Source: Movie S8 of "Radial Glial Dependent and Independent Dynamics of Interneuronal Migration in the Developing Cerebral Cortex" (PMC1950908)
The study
The authors live-image interneurons that come from the ganglionic eminence, together with radial glia, in embryonic mouse cortex. They ask how interneurons move within the cerebral wall and what influence, if any, radial glia have on that movement.

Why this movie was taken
It is one of several examples filmed in the ventricular zone, where interneurons can meet radial glial cell bodies. The tissue is a 200 µm coronal slice of embryonic day 16 Dlx5/6-cre-IRES-EGFP cortex, kept in culture and imaged by confocal microscopy with a 20x objective. Green is EGFP in interneurons generated in the ganglionic eminence. Red is DsRed2 driven by the radial glia-specific BLBP promoter, electroporated so that only some radial glia are labelled. Single panel, a narrow strip of tissue with black margins; the yellow arrowhead, added by the authors, marks the interneuron of interest. 12 frames covering 3.0 h (about 16 min apart if evenly spaced). No clock, scale bar or orientation label is visible.

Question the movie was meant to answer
How do the marked interneuron and the red radial glial cell behave relative to each other over time?

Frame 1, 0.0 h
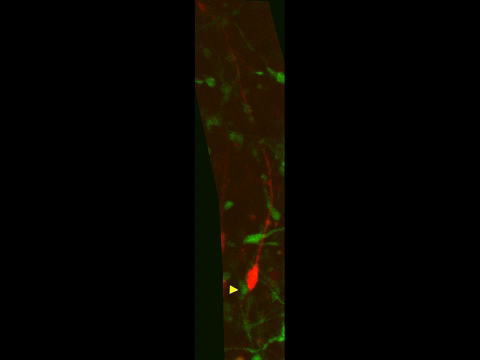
The ventricular zone of this embryonic cortex holds two cell populations with different origins. Radial glia are its resident progenitors: each keeps a soma near the ventricle and sends a long fibre toward the pia. From other work, their nuclei move up and down with the cell cycle and divide at the ventricular surface. Interneurons arrive from the ganglionic eminence, steering with a branched leading process and pulling the nucleus forward in jumps, often tangentially but also radially, toward or away from the ventricle. The movie asks whether one cell's movement is linked to the other's when they meet.

At the start, one DsRed2-labelled radial glial cell has a spindle-shaped soma tapering into a single long fibre, which probably points toward the pia and puts the ventricle at the opposite end. The elongated soma suggests interphase, since a dividing cell would round up. The marked interneuron, weak in EGFP, lies against the soma's presumed ventricular end; the two look adjacent, though this resolution cannot prove membrane contact. A brighter interneuron lies across the fibre higher up with its processes running sideways, so interneurons here need not align with radial fibres. Most radial glia are unlabelled, so the marked cell probably touches others unseen. A single frame cannot show who is moving.

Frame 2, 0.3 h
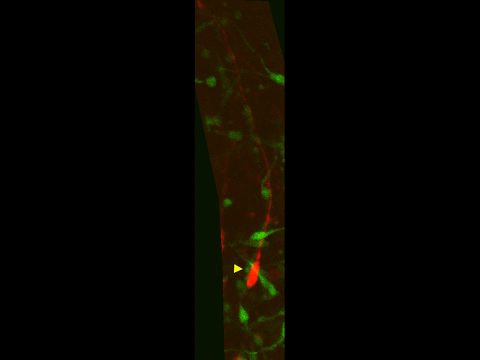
The marked interneuron is apparently advancing along the radial glial cell, which stays put. Its weak EGFP profile has passed from the soma's presumed ventricular end to beside its fibre end, most of a soma length in about 16 minutes, while the glial soma shifts only as slightly as neighbouring tissue. That speed fits one nuclear jump, probably microtubule and actomyosin forces drawing the nucleus into the leading process. Identity is uncertain: a dim EGFP profile remains near the starting place.

A second interneuron now extends a thick process that crosses the soma, where the two signals overlap; they may lie at different depths, so this does not prove contact. Higher up, the transverse interneuron's soma advances along its upper process. The lower process is no longer visible, but a dim, soma-like EGFP profile now lies just beneath the bright cell at that level, so the lost process may have belonged to a second interneuron and branch selection cannot be inferred. Another interneuron appears to move pia-ward beside the fibre. So far, the interneurons move and the glial soma does not visibly respond.

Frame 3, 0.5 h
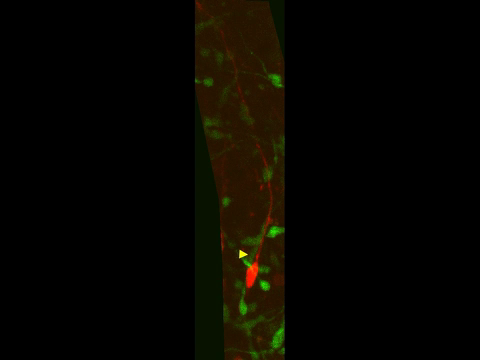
The marked interneuron keeps moving toward the presumed pia and has now cleared the glial soma. Its faint EGFP profile is stretched beside the first stretch of fibre, while the glial soma stays in place. Its long axis now parallels the fibre, as expected if it uses the fibre as a track, though an unlabelled neighbour could guide it equally well. The dim profile near its starting place has not moved, so that is probably a separate cell, which makes the identification somewhat firmer.

Neighbours show that a fibre does not dictate direction. The bright transverse interneuron has carried its soma across the fibre and off the other side without turning. Below, another interneuron advances pia-ward behind a leading process that now reaches the glial soma's ventricular end. The interneuron whose process crossed the soma has shortened and rounded next to it; the brighter process on the far side may still be its own, but the connection is hidden.

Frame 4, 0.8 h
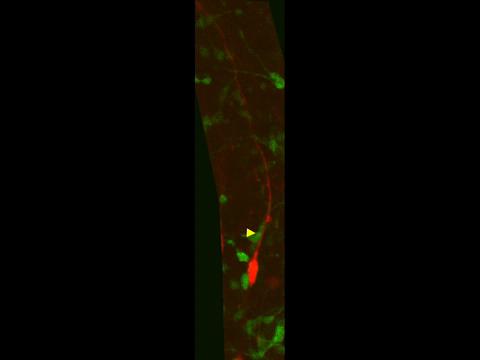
The marked interneuron continues toward the presumed pia beside the fibre. Its EGFP soma now looks compact, with a process running ahead along the fibre, as after a nuclear jump. However, another EGFP profile already lay here at 0.5 h, so overlap or mistaken identity could exaggerate this step.

The glial soma is slightly slimmer, with a longer taper into its fibre, but its small pia-ward shift is close to that of neighbouring tissue. That is too little to call nuclear migration or a response to contact.

Two neighbours show clear somal translocation. A bright interneuron soma now sits where the crossing process emerged, and both profiles on the opposite side are gone. One probably passed across the glial cell, behind or in front, supporting the idea that the process belonged to it. The interneuron below has advanced nearly one glial soma length, following its earlier leading process, and now lies alongside the soma. Interneurons thus pass this radial glial cell both radially and obliquely.

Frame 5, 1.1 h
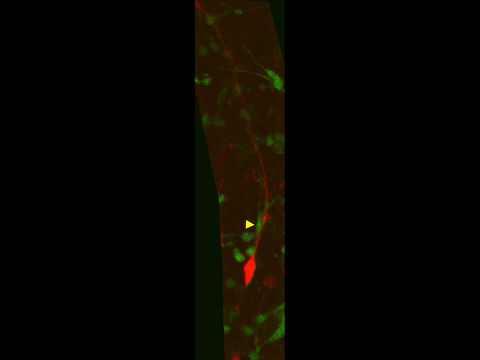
The marked interneuron keeps moving toward the presumed pia, with its EGFP profile drawn out into a slim spindle against the fibre beside a DsRed2 swelling. That close alignment fits use of the fibre as a track, although unlabelled neighbours could also guide it. A rounder EGFP cell remains off the fibre near the earlier position, so the compact "soma" described at 0.8 h probably combined two cells, and a nuclear jump there is doubtful.

A second interneuron probably follows the same route: the cell alongside the glial soma is gone, and a rounded one now sits at the base of the fibre, about one soma length farther on. The brighter neighbour mostly shifts with the tissue.

The glial soma broadens but stays in place and does not round up for division. A faint DsRed2 process is clearer at its other end, supporting the presumed ventricular orientation. The interneurons are still doing the moving.

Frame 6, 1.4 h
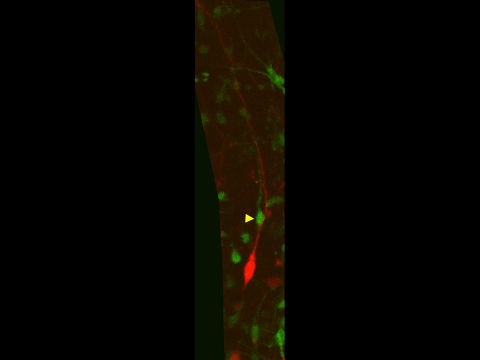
The marked interneuron gains only a little ground this interval but reorganises along the fibre. The slim EGFP spindle of 1.1 h is now a plump, brighter soma with a longer process reaching pia-ward beside the radial fibre, by more than one glial soma length. The soma moves only slightly farther than the surrounding tissue. Probably the nucleus has moved into a swelling at the base of the leading process while the tip explores ahead, although a change in focal depth could also make the soma look fuller.

The rounded interneuron at the fibre's base has vanished. It may have left the focal plane, or jumped up the fibre to become the soma now marked, in which case the earlier spindle could have been its leading process. The brighter neighbour stays put but now points a tapered process pia-ward, off the fibre.

The glial soma draws out a longer taper toward its fibre, yet its widest part stays in place, so nothing shows it following the interneuron.

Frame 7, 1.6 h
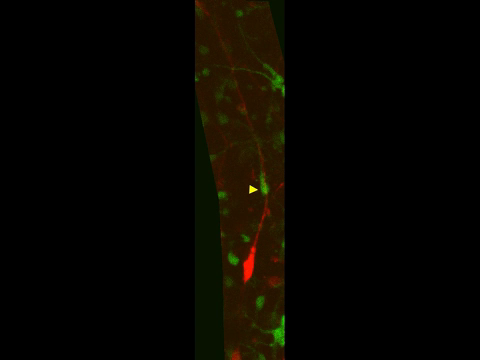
The marked interneuron makes its clearest jump so far, its soma advancing about one glial soma length toward the presumed pia. It passes the DsRed2 swelling and now overlaps the fibre itself, in territory its long leading process occupied at 1.4 h. Little process remains visible ahead, so the soma has probably caught up with it: extension first, then rapid nuclear translocation, perhaps with actomyosin pushing from behind. Staying with the fibre past its bend strengthens the case for a track, though the overlap could still be cells at different depths.

Near the glial soma's ventricular end, another interneuron has apparently advanced along its earlier leading process and now shows a compact soma. The brighter neighbour beside the fibre loses its taper and barely moves, as in a pause or reorientation.

The glial soma becomes more angular, with a small bulge at the fibre's base, possibly cytoplasm entering the process. Its body shifts little more than nearby tissue, so the gap to the marked interneuron widens.

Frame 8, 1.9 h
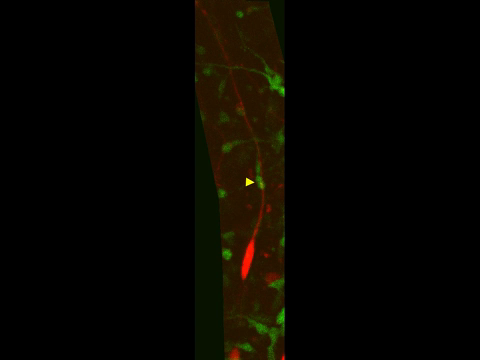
The marked interneuron keeps creeping toward the presumed pia, but far more slowly than in its last jump: its soma gains only slightly more than the tissue drifts. It has become small and compact, still overlapping the fibre, with a thin EGFP extension ahead. The cell has probably returned to the exploratory phase between nuclear jumps.

The radial glial soma smooths from an angular body into a slender spindle, and the bulge at the fibre's base is gone, probably merged into it. The cytoplasm, perhaps the nucleus too, seems redistributed fibreward, but the ventricular tip only drifts with the tissue, so this is not yet convincing translocation. The DsRed2 "swelling" now lies off the fibre, so it was probably a separate structure rather than part of this cell.

The bright neighbour rounds up and moves sideways away from the glial soma. Above the marked cell, another interneuron stretches a process across the fibre, so fibre alignment remains optional. The compact interneuron near the ventricular end is no longer identifiable.

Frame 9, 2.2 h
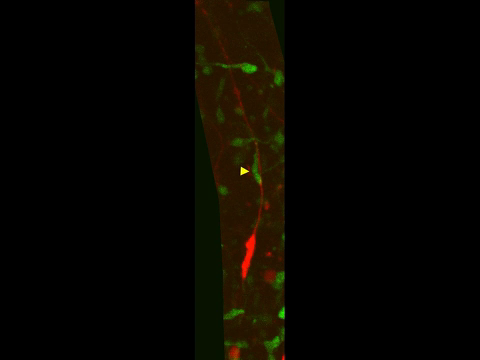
The marked interneuron appears to be moving its bulk forward again. At 1.9 h its fullest part was at the rear with a narrower process ahead, whereas the EGFP profile is now widest in the territory of that process and tapers back to a tail. The tail advances a little more than the tissue drift and still overlaps the DsRed2 fibre, while the fuller body bows out alongside it. Probably the nucleus or a cytoplasmic swelling is entering the leading process before the rear follows.

The radial glial soma becomes lopsided, with its bulk moved into the fibreward half while its ventricular tip hardly shifts. Its widest part now lies a third to half of the starting soma length farther toward the fibre, after a similar shift in the previous interval. Two steps in the same direction suggest that cell content, perhaps including the nucleus, is moving along the cell. Squeezing by unlabelled neighbours remains possible, and the marked interneuron is too far ahead for this to look like a contact response.

Higher up, a bright interneuron's soma has apparently jumped along the process it held across the fibre. Another near the ventricular side probably did likewise, so crosswise migration continues alongside fibre-aligned movement.

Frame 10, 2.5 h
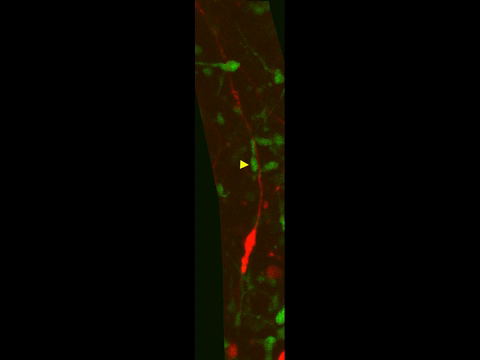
The marked interneuron completes the step begun at 2.2 h: its rear has caught up. The EGFP tail that overlapped the fibre is gone, leaving a compact soma close to where the fuller part already was, with a process running pia-ward beside the fibre. Probably the nucleus went first, the trailing cytoplasm contracted behind it, and the leading process is exploring again, although a crosswise interneuron at its tip may add to its apparent length.

The radial glial soma now concentrates its bulk fibreward, leaving a narrow waist and a small ventricular swelling. The whole soma advances roughly a tenth of its length, more than some nearby landmarks. The bulge has persisted, so slow nuclear migration is more plausible than at 2.2 h, but nothing ties it to the distant interneuron.

Near the soma's ventricular end, an interneuron now shows a long process aligned radially toward it. Another cell occupies the former path of a thin process opposite the marked cell. The upper transverse interneuron draws its soma onto the fibre, continuing in the same direction behind the leading process it already held across it.

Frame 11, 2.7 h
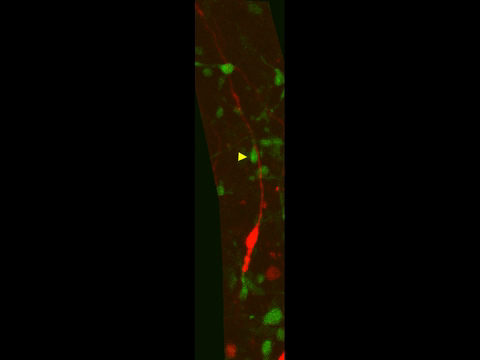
The marked interneuron takes another step along the radial fibre: its soma advances by more than half its own length toward the presumed pia, while nearby DsRed2 landmarks hardly move. The soma now fills the base of the process it held out at 2.5 h, leaving only a short taper beside the fibre. That is probably nuclear translocation into the leading process, and shows that much of that process was its own.

A crosswise interneuron behind it brings its rounded soma to the fibre, behind a process that crosses to the other side. Near the glial soma's ventricular end, the interneuron apparently follows its radial process in the same way and now overlaps the glial tip.

The radial glial soma again edges fibreward by under a tenth of its length, with a rounder bulk above a thin, beaded ventricular portion. A second such shift favours slow nuclear migration, though DsRed2 does not outline the nucleus. The interneuron moves faster, and nothing shows that contact drives either cell.

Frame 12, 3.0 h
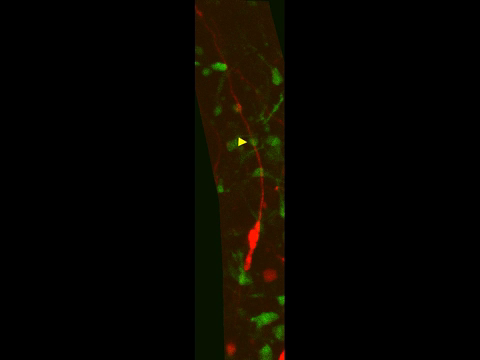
The marked interneuron seems to make one more jump along the radial fibre: the marked EGFP soma lies about its own length farther toward the presumed pia, at the tip of the short taper held ahead at 2.7 h. That again fits nuclear translocation into the leading process. However, the marked profile is now rounder, dimmer, about half its former area and directly over the fibre. A new profile, as large as the marked soma was, lies on the near side of the fibre, and one of the two crosswise interneurons opposite is no longer visible there. The cell may be leaving the focal plane, or a crosswise interneuron may have moved into this spot, so this last step is uncertain.

Crosswise traffic persists: the interneuron behind now straddles the fibre, and the upper transverse soma has moved off it sideways. At the glial soma's ventricular tip, another interneuron has gathered its bulk against the cell.

The glial bulge and ventricular tip both edge slightly fibreward. Allowing for drift, the bulk of the soma has moved roughly one starting soma length in 3 h, leaving a narrow ventricular portion behind, which makes slow nuclear migration probable although the nucleus is unlabelled. If its identity holds, the marked interneuron travelled about five starting soma lengths in the same time, far outpacing the radial glial cell. This is consistent with guidance by the fibre but not proof of it.

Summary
Interneurons migrate through a ventricular zone built by radial glia. They extend a branched leading process and then pull the nucleus into it. The marked interneuron begins beside the presumed ventricular end of a DsRed2-labelled radial glial soma (0 h). It passes the soma by 0.5 h and then follows the fibre toward the presumed pia. Its clearest cycle is a long process at 1.4 h, a soma jump at 1.6 h and a pause at 1.9 h; smaller steps follow to 3.0 h. In cultured cortical interneurons, leading-process swellings last about 11 minutes and translocations occur about 2.5 times an hour [PMC7642122], so frames 16 minutes apart probably miss parts of the cycle. Other interneurons cross the fibre throughout.

Allowing for drift, the marked interneuron travels roughly five starting glial soma lengths in 3 h. The radial glial cell changes more slowly: its soma lengthens by two-thirds or more, and its bulk shifts fibreward by roughly one starting soma length, chiefly after 1.6 h. Its ventricular tip moves less, and part of that is tissue drift. Slow nuclear migration is probable, although the nucleus is unlabelled.

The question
The movie answers partly. The marked interneuron meets the radial glial soma, passes it and moves along its fibre in the same pia-ward direction, in jumps and pauses (0–0.8 h, 1.6 h, 2.2–3.0 h). The glial cell keeps its fibre, elongates and shifts its bulk the same way, but more slowly and mostly after the interneuron has left the soma, so the gap widens. This describes their relative movement well and is consistent with guidance by the fibre. It does not prove adhesion, guidance or a glial response: focal depth is uncertain, most glia are unlabelled, and the interneuron's identity is uncertain early (0.3–1.4 h) and at 3.0 h, when a crosswise interneuron may have moved into its place.

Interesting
1. The radial glial soma changes from a short spindle (0 h) to a bulge above a narrow ventricular portion (3.0 h), with most of the shift in one direction from 1.6 h. This could be cell-cycle-linked nuclear migration; neural progenitors move the nucleus basally in G1 [PMC11659106]. Squeezing by neighbours could also contribute. I am confident of the shape change and moderately confident of nuclear movement. A nuclear label with a cell-cycle reporter would test it, comparing glia with and without interneuron contact.

2. Interneurons use the same fibre differently: the marked cell follows it while others cross it (0–0.5 h, 2.5–3.0 h). They may differ in adhesion, subtype or leading-process direction. The mixed behaviour is clear; its cause is unknown. Gap-junction-mediated attachment to radial glia has been implicated in radial interneuron migration [PMC10538647], so subtype labels and disruption of connexins could separate these.

3. Several interneurons appear beside the glial soma in turn (0 h, 0.8 h, 3.0 h). The soma could be a preferred stopping place, or simply lie in a crowded path. I have low confidence. Dwell times beside somata could be compared with random positions, using high-resolution three-dimensional imaging with membrane labels.

